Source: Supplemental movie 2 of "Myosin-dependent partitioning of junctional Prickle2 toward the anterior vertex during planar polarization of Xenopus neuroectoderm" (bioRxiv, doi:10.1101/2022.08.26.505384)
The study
The authors excise dorsal tissue from Xenopus laevis gastrulae and film the apical surface of the presumptive neuroectoderm, to ask how Pk2 is distributed along the junctions between neighbouring cells and whether non-muscle myosin II matters for this.

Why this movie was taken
It is the myosin-perturbed counterpart of a control movie. The stage 11 (mid-gastrula) embryo was injected with mRNA for Pk2 tagged with mNeonGreen, shown here in greyscale (brighter means more Pk2), and for Mypt1TA, a constitutively active mutant of the myosin-binding subunit of myosin phosphatase, used to lower myosin II activity. Single panel, spinning disk confocal, 63x oil objective, maximum projection of a z stack. The printed clock runs from 0 to 20 min over 21 frames, so about 1 min per frame; the general methods instead describe 30 s intervals for 10 min. No scale bar or anterior-posterior axis is marked on the frames shown.

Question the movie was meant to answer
When myosin II activity is reduced, how is junctional Pk2 distributed around the cell, and does its position along the junctions change over time?

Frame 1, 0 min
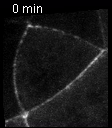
The system is a sheet of presumptive neuroectoderm cells, joined by apical junctions that meet at vertices. Prickle2 is a cytoplasmic core planar polarity protein. In other vertebrate epithelia Prickle is held at the membrane largely by Vangl, and becomes enriched on one side of each cell while Frizzled–Dishevelled complexes occupy the opposite side. Myosin II tenses the same junctions by pulling on actin. Mypt1TA keeps myosin phosphatase active, so it should dephosphorylate myosin light chain and weaken that pull; in the older Xenopus neural plate, active Mypt1 left Vangl2 unpolarised [PMC4467192]. The movie therefore tests whether Pk2 still concentrates in particular places, and shifts along the junctions, when contractility is low.

At the start, Pk2 lines the whole perimeter of a three-sided cell, so reduced myosin has not stripped it from the junctions. The distribution is uneven, though: one long junction carries a nearly continuous line about twice as bright as the rest, strongest toward its outer end, while a beaded junction and a more curved side carry weaker Pk2. Vertices are also enriched, especially the lower corner, where four junctions meet. All three sides bow outward, which would fit slack junctions, but a single frame cannot measure tension. The brighter side need not mean polarity, because its signal sums two abutting membranes, and the neighbour there may simply express more Pk2.

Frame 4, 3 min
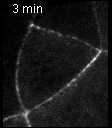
The cell keeps the same broad Pk2 pattern over these three minutes while its apical outline changes slightly. The long junction remains the most enriched, with Pk2 still strongest toward the same end, though the line now looks more broken into clusters, including a pair near its middle. On the beaded junction, the clusters at and just beside the vertex stay next to each other rather than travelling away. Pk2 is probably exchanging and regrouping locally within complexes, perhaps held by Vangl, though this movie does not measure turnover. Pk2 dims by about 40% on the curved side near that same vertex, but changes in focus could contribute.

The beaded junction shortens gradually by about 6% and loses much of its bow, while the long junction shortens by only 2–3%. Low myosin has therefore not frozen the cell's shape. Residual contractility, pulling by neighbours or a slight tilt of the sheet could each explain this, so the earlier link between bowing and slack junctions remains tentative.

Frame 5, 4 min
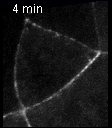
The cell stretches unevenly, and its Pk2 clusters are mostly carried with the junctions. The beaded junction lengthens by about 7% as its outer vertex shifts away, undoing the earlier shortening, so that shortening was a fluctuation rather than a sustained contraction. This junction also becomes straighter, which fits pulling from outside the cell better than its own constriction, although tilt of the sheet is still possible. The long junction meanwhile shortens by about 3–4%.

The Pk2 clusters on the beaded junction keep their order, but the added length is not shared evenly. The two beads nearest the outer vertex follow it at unchanged distances, and the gap beyond them widens, while the beads farther along keep their mutual spacing. The brighter patch on the curved side likewise stays just under a third of the way up from the lower corner. Over this minute, complexes attached to junctional membrane or cortex explain the pattern well.

On the long junction, Pk2 remains strongest toward the same end, and beads now fill much of the thin stretch beside the lower corner, probably by local regrouping. A small cluster lies just inside the brighter end, which could be a membrane fold or an internalising vesicle.

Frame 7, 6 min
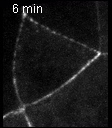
The cell keeps lengthening along its beaded junction, which gains about 7% and stays nearly straight, while its Pk2 beads keep their order. Those in the half nearer the outer vertex move with it at nearly constant distances, so most of the extension lies in the far half, toward the long junction. This again fits clusters carried with the membrane. The patch on the curved side also remains about a third of the way up.

The long junction barely changes length, its Pk2 forming a smoother line still strongest at the same end, with a cluster a little under two-fifths of the way along growing brighter. The cluster just inside the bright end merges with the line by 5 min; a fold flattening out would do this, but so would a vesicle joining the membrane. Pk2 brightens at the outer vertex, perhaps by local accumulation, though refocusing is possible.

The four junctions at the lower corner may not share one point; a very short edge there may be separating two vertices.

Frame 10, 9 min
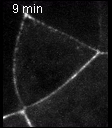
The cell's elongation along the beaded junction stalls and partly reverses, with a loss of about 3%, while the curved side lengthens by about 3% and the long junction holds. Low myosin thus still permits small fluctuations in both directions, without sustained contraction of one junction.

Pk2 is partly carried with the membrane, but some clusters now move along it. Beside the outer vertex, the nearest bead closes to about half its starting distance and the two become one bright patch. The bead may have slid, or new Pk2 may have filled the gap.

On the long junction, Pk2 near the outer end weakens while the cluster beyond a third of the way brightens until the two are about equal. That cluster also ends slightly nearer the outer end, moving from about 38% to 34% of the side and away from the lower corner, although the side keeps its length. The shift is small, but it fits a slow slide better than strict anchoring. On the curved side, the patch becomes less distinct as neighbouring beads brighten, and beads in the upper half lie a little nearer the outer vertex.

The lower corner now resolves more clearly into two vertices joined by a very short edge, and one neighbour's junction there brightens by about a third.

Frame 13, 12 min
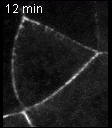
The cell gathers more Pk2 on all three sides while holding its shape: each side ends within about 1% of its starting length, after a brief 2% excursion of the curved one. Mean junctional Pk2 rises by about 15%, most strongly on the curved side beside the outer vertex, where it grows by half. Fresh delivery to the membrane could do this, as could the sheet coming into better focus. With Mypt1TA present, the cell shows no sustained contraction of any junction.

The long junction's brightest cluster stays just over a third of the way from the outer end throughout, so its slow outward shift pauses. The stretch beyond it fills in, extending the bright segment toward the lower corner, and the long junction becomes more even along its length.

On the beaded junction, Pk2 spreads along the stretch beside the outer vertex, roughly doubling the enriched length to about a fifth of the side. Beads farther out keep their order and nearly their spacing, shifting at most about 4% of the side toward that vertex, so local filling probably contributes more than sliding. Faint clusters inside this side change from minute to minute, and could be folds or vesicles.

The very short edge at the lower corner does not lengthen, weakening my suggestion that its vertices are separating.

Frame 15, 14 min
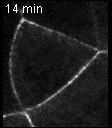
The cell widens slightly: the long and beaded junctions each lengthen by about 3%, the long one all in the second minute, and the curved side bulges a little more. Such a brief outward fluctuation suggests slack or an outside pull, but it is close to measurement error because the crowded lower corner is hard to place.

Two clusters on the long junction keep their relative positions through this change, at about a third and just under half of the way from the outer end, even as the farther one brightens to equal its neighbour. A third brightens closer to that end, just over a fifth of the way along. Over these two minutes relative brightness thus changes while position hardly does, probably through local exchange or clustering.

On the beaded junction, the brightest part of the enriched stretch draws closer to the outer vertex, from about 17% to 12% of the side, by a short slide or by new Pk2 on its near side. The next beads stay put, but their gap partly fills. Pk2 on the curved side beside the outer vertex gains a further fifth and becomes more continuous. A neighbour's junction there comes into view, so refocusing may contribute.

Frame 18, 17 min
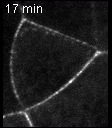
The cell redistributes Pk2 along its junctions while its outline barely changes, each side staying within about 1–2% of its length. On the long junction, the cluster slightly under halfway from the outer end is now clearly brightest for three successive minutes, while its neighbour, about a third of the way along, weakens without moving toward it. Unequal gain and loss explains that exchange better than gliding.

The third cluster behaves differently. It moves toward the outer end, from just over a fifth of the side to about 18–19%, and away from the lower corner although the side keeps its length. It then dims but can still be followed, as that end vertex brightens unevenly to its strongest by the last minute. This looks like a slow slide, though fading with new clustering beside it could imitate one.

Pk2 dims and breaks into beads on the beaded junction's enriched stretch, as a row of puncta sharpens just inside it, with others inside the nearby curved side, which keeps its own strong Pk2. This could be internalisation, but none is seen detaching, and a row parallel to the junction also fits membrane folds or a tilted lateral membrane in projection.

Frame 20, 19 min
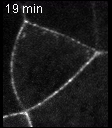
The cell draws in along its beaded junction, which shortens by about 5%, mostly in the second minute, as its outer vertex moves inward. The curved side barely changes length and the long junction loses at most about 3%. This is as large as the earlier fluctuations, so low myosin still permits small movements. One corner shifting inward could reflect residual contractility, release of an outside pull, or tilt.

The bead beside the moving vertex travels with it, keeping nearly the same spacing. On the long junction, the brightest cluster stays about two-fifths of the way from the outer end, while a smaller one nearer that end brightens and moves from about 19% to 15% of the side. It gains distance from the lower corner as it does so, so shortening alone does not explain the move. A faint cluster about a sixth of the way from the lower corner brightens by up to half without moving. Pk2 thus slides at one site and changes only in amount at another, along the same junction. Pk2 at the long junction's outer end vertex dims, so its peak was transient, or out of focus now.

Part of the row of inner puncta fades while a patch inside the curved side strengthens; none is seen heading inward, so internalisation remains unsupported.

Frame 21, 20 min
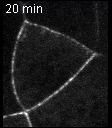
The cell draws in at the vertex shared by its long and beaded junctions, shortening them by about 3% and 2–3%. The beaded junction bows out more as the curved side flattens slightly, so the cell changes shape without clear constriction. A neighbour's faint junction shifts the opposite way, so local pulling or tilt is as likely as residual contractility.

Pk2 stays unevenly spread along the long junction, though its outer and inner thirds are now about equally bright. Its cluster near the lower corner holds position, and most of the shortening lies beyond the brightest cluster, toward the moving vertex. That cluster's peak shifts about 2% of the side's length toward this vertex, which could be a small slide or uneven gain within an elongated cluster.

The beaded junction's Pk2 becomes smoother, and the inner puncta along it fade with no visible inward movement, while a patch inside the curved side remains. Over 20 min with Mypt1TA, some Pk2 sites changed only in brightness and others crept slowly toward a vertex, yet Pk2 gathered at no single vertex. Judging myosin's contribution requires the control movie.

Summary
Presumptive neuroectoderm cells share apical junctions, where Prickle2 (Pk2) sits at the membrane, probably in complexes with Vangl, while actomyosin tenses the same edges. Mypt1TA should weaken that pull. Throughout the movie, one three-sided cell kept Pk2 on all its sides, with the long junction most enriched.

The beaded junction shortened until 3 min, lengthened and straightened until 6–7 min, then fluctuated by a few percent and bowed again by 20 min. The long junction ended about 10% shorter; most of the early loss came by 4 min, was partly regained around 14–17 min, and returned at the end. Its cause is unknown.

Junctional Pk2 rose by about half overall, mainly after 9 min, and became more even. The long junction started about twice as bright as the other sides and ended about 1.5 times as bright, and its outer third, at first nearly twice as bright as the inner third, ended equal to it. The curved side beside the outer vertex gained most. Better focus could account for part of the rise.

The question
With Mypt1TA, Pk2 remains around the whole perimeter, richest on one long junction, without gathering at one vertex. Its position does change, slowly. On the long junction, one cluster crept from about 42% of the way from the outer end at 2 min to 34% at 9 min, paused, and lay at about 28% by 20 min; another went from about 22% to 12% between 14 and 20 min. Both also moved away from the lower corner, so shortening alone does not explain it. Weaker drift appeared on the other two sides, while some clusters, such as the one nearest the lower corner after 13 min, stayed put. The brightest site switched inward around 9–10 min by unequal gain and loss, not by sliding.

In the control movie, clusters on the two junctions I measured moved steadily toward one end, crossing roughly 10–30% of the junction in 24 min, and Pk2 stayed concentrated near that end. Movement along junctions therefore occurs in both conditions; what this cell lacks is a lasting concentration at one vertex. In the older neural plate, active Mypt1 also abolished Vangl2 polarity [PMC4467192], so a need for myosin is plausible. One cell per condition, no measure of myosin activity, unknown tissue axis, minute-scale sampling and possible tilt or refocusing limit the answer.

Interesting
1. Pk2 puncta lie just inside the beaded and curved sides near their shared vertex, clearest from 14 min; those along the beaded side had faded by 20 min, while a patch inside the curved side persisted. They could be membrane folds, a tilted lateral membrane or vesicles. I am confident they appear, but unsure what they are. A membrane marker, an endocytic marker and full z stacks would separate these.

2. Some Pk2 sites gain and lose brightness in place while others on the same junction creep toward a vertex. This could mean exchange within held complexes alongside slow transport or membrane flow. I am fairly sure of the creep, less sure of its cause, because uneven shortening or tilt would also shift clusters. FRAP or photoconversion of single clusters, beside a second junctional marker, would separate exchange, sliding and flow.

3. Pk2 brightens on the neighbours' junctions at the lower corner, one of them by about 60% to a peak near 10 min before partly fading, as that corner resolves into close vertices. Elsewhere in the Xenopus neural plate Pk2 is enriched at shrinking junctions [PMC6115189], but here Pk2 also rose on sides that kept their length. Remodelling or flattening of the sheet into focus could produce this. Ratio imaging against a membrane marker, with mosaic Pk2 expression, would test this and show which cell contributes the Pk2.

